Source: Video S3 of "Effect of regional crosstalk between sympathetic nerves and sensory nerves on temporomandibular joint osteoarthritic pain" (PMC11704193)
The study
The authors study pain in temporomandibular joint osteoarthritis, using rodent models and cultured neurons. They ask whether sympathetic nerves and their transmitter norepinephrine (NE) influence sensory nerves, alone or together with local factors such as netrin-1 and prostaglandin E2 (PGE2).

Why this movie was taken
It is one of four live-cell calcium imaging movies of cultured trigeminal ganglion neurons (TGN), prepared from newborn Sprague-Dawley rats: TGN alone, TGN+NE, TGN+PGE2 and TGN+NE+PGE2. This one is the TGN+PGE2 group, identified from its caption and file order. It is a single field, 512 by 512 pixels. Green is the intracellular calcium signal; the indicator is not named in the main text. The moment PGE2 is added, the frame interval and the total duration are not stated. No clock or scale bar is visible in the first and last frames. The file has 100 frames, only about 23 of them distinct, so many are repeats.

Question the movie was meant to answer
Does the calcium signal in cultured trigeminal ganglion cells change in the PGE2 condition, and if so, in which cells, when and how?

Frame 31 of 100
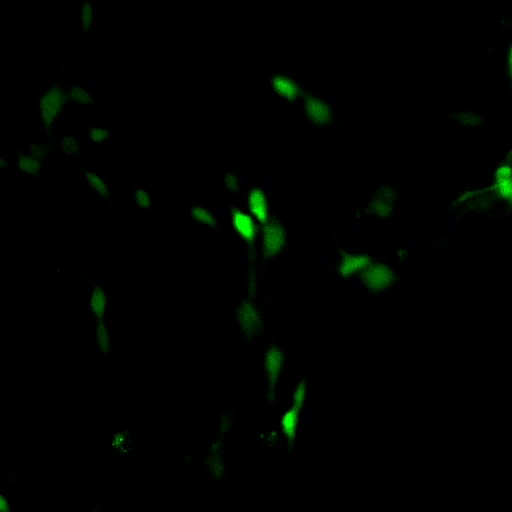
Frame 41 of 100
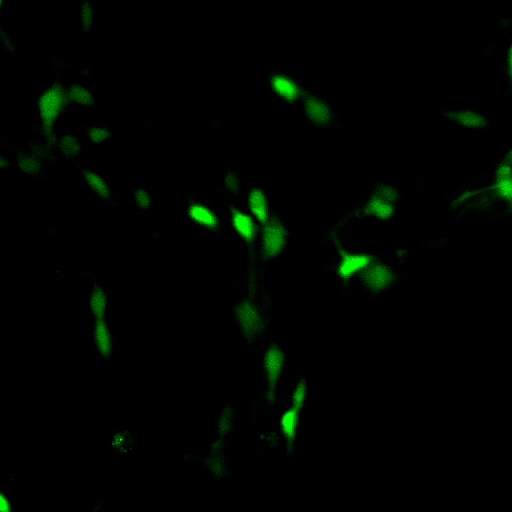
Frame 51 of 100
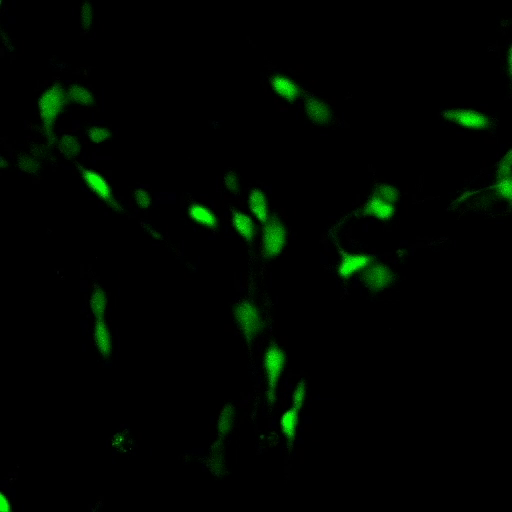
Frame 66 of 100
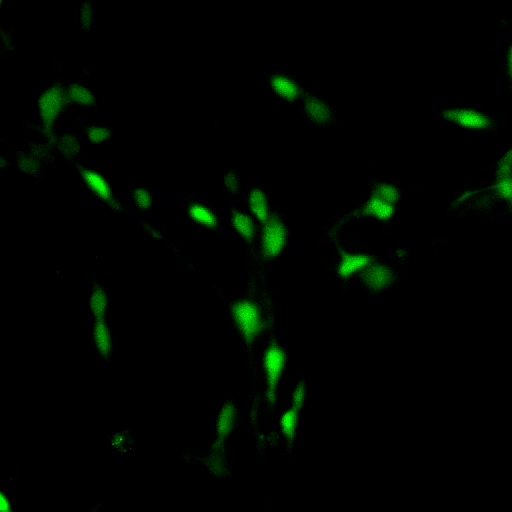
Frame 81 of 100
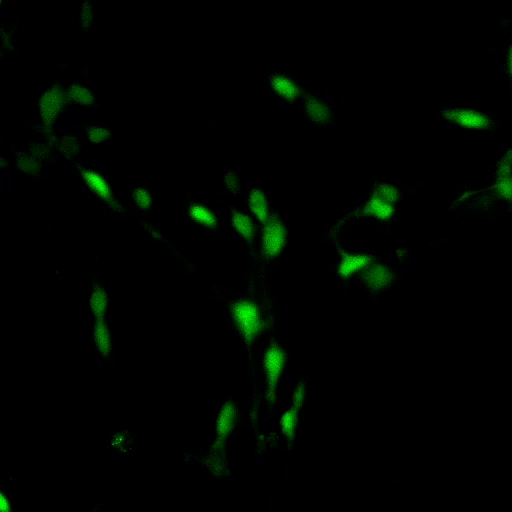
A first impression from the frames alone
Slender cells respond fast and early; plump or tapering candidate neurons ramp slowly and late. Seen: slender and spindle cells brighten sharply between frames 28 and 36, and several then fade, while the adjacent plump, teardrop and diamond-shaped somata climb over many samples to about frames 66 to 77. Established (cited in the notes): under potassium depolarization of other trigeminal cultures, neurons are fast and glia delayed. Inference: PGE2 may first act on glia-like cells, which then drive neurons, or the slender cells may themselves be neurons with more calcium-coupled receptors. The isolated and far-side slender cells respond late, so the split by shape is imperfect.

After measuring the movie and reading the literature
Cell shape does not clearly predict calcium timing
In one field of cultured trigeminal cells given the pain mediator PGE2, cells light up at very different times and speeds, but among 24 measured cells slender ones were not reliably faster than plump ones, so the movie does not support glia responding before neurons.

What the glia-first idea needs, identity markers and a test of cause, is missing from this movie, and the shape rule offered in their place did not reach significance.

Seen: in one field of cultured trigeminal cells with PGE2, 29 of 31 segmented cells raise their calcium, against 0 of 17 in the untreated movie. They do so at different times and speeds. The movie holds about 20 true samples, each repeated five times. The contrast between the named cells is real: five slender central cells reach half-maximum at samples 7.2-8.4, within 0.9-2.1 samples, while the plump, diamond and teardrop cells reach it at 10.0-12.9, taking 3.9-6.3. Pixels within each slow soma rise over similar times, so overlapping cells do not explain the ramps. Drift is small and debris does not brighten. The fastest cells clip, but unsaturated pixels give the same answer.

Those cells were opposite examples. Across 24 somata, rise time shows no significant relation to elongation (rho -0.23, p 0.29), width (-0.03), area (-0.08) or taper (0.21). A fast rise occurs in 8 of 14 elongated cells and 2 of 10 others (p 0.10); split by width, it is 5 of 12 in each half. A round cell and a plump one are early and fast, while a slender cell in the central region is late and slow. 

Against this reading, the elongation trends lean the reader's way: p 0.056 at one of four cut-offs with 25 regions, and p 0.08 in the NE plus PGE2 movie, where almost all timing falls within about one sample. Power for a modest correlation was 47-70%. A weak effect is not excluded, and no second PGE2 field exists.

Even a real shape effect would not point to glia. The paper's Fig. 11 shows slender spindle-shaped somata carrying the neuronal marker beta3-tubulin in sister cultures, beside some nuclei without it. Cultured trigeminal glia can also become spindle-shaped. Shape therefore cannot separate the two.

The best account is ordinary spread: later cells rise more slowly (rho 0.72), perhaps through lower sensitivity, which is inference. Neighbours under 45 pixels share onset more than chance (p 0.0036, 14 pairs), but blur may contribute.

Fig. 12 shows the staggered recruitment without analysing it, and by eye its 'Before' panel matches frame 26, when some cells have already responded. The nearest opened study, PMC3699553, shows that both neurons and glia can respond in mixed ganglion cultures, to glutamate. Staining the imaged field and adding a vehicle control would settle the question.

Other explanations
1. Glia-like slender cells respond first and drive neurons (about 5%). The tests it needs, identity markers in this field and blocking or isolating the glia, cannot be run here. For: central early cells are slender and touch later plump ones. Against: exceptions in both directions, and Fig. 11c,d shows many slender spindle-shaped somata positive for the neuronal marker beta3-tubulin in this lab's TGN cultures, so slender does not mean glia. 2. A weak real link of elongation to speed, or identity-dependent kinetics with no relay (about 18%); slender cells could equally be neurons. For: the non-significant trends above, and unlabelled nuclei beside the beta3-tubulin cells in Fig. 11, suggesting mixed cultures. Against: no test reached significance; width and area null. 3. Uneven drug arrival or local coupling (may combine with the best explanation). For: pairs under 45 px have similar half-times (mean difference 1.11 vs 2.04 shuffled, p 0.0036, 14 pairs). Against: no similarity at 45-80 px (2.28, p 0.78), touching cells may blur together, half-time has no x or y trend. 4. Clipping, repeats, drift or overlap make the ramps (under 5%): unsaturated-pixel, pixelwise and debris checks argue against. 5. Addition artefact: some cells dip at sample 5 (33: 40 to 29; 26: 39 to 30); no vehicle-addition control is described, so not excluded as a contributor.

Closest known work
Nearest opened: PMC3699553 (passages), calcium imaging of neurons and satellite glia in mixed DRG culture; both respond to glutamate (51/56 and 34/40), buffer alone gave none. Same: mixed sensory-ganglion culture, both types can respond. Differs: glutamate rather than PGE2, no shape-kinetics rule in passages read. PMC11704193 (source, opened): same movie, group bars only. PMC8946888 (opened, passages): cultured trigeminal glia become spindle-shaped and lose glutamine synthetase, the basis for 'slender may be glia'. PMC3639628 (opened, passages): DRG neuron calcium responses to mixtures containing PGE2, not PGE2 alone. PMC7148261 (opened, passages): review of trigeminal cross-talk, citing Suadicani et al. 2010, not found in the open search. PMC3048859 (abstract only): PGE2 synthesis in trigeminal cultures. The reader's potassium-depolarization precedent was searched for and not located. Left as new: nothing established; a spread of PGE2 response times in one field.

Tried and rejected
Tried without a significant shape relation: unsaturated pixels, four aspect-ratio cut-offs, bright responders, central cluster, taper index, fast/slow counts by elongation, width and non-blind eye sorting, removal of neurite region 19. Overlapping-cell origin of slow ramps rejected; drift and global brightening rejected. No field-wide gradient of half-time; rise has a weak x trend (rho -0.43, p 0.03, uncorrected). Neighbour synchrony kept only as a lead because of blur. One script stopped at a print line and was rerun corrected.

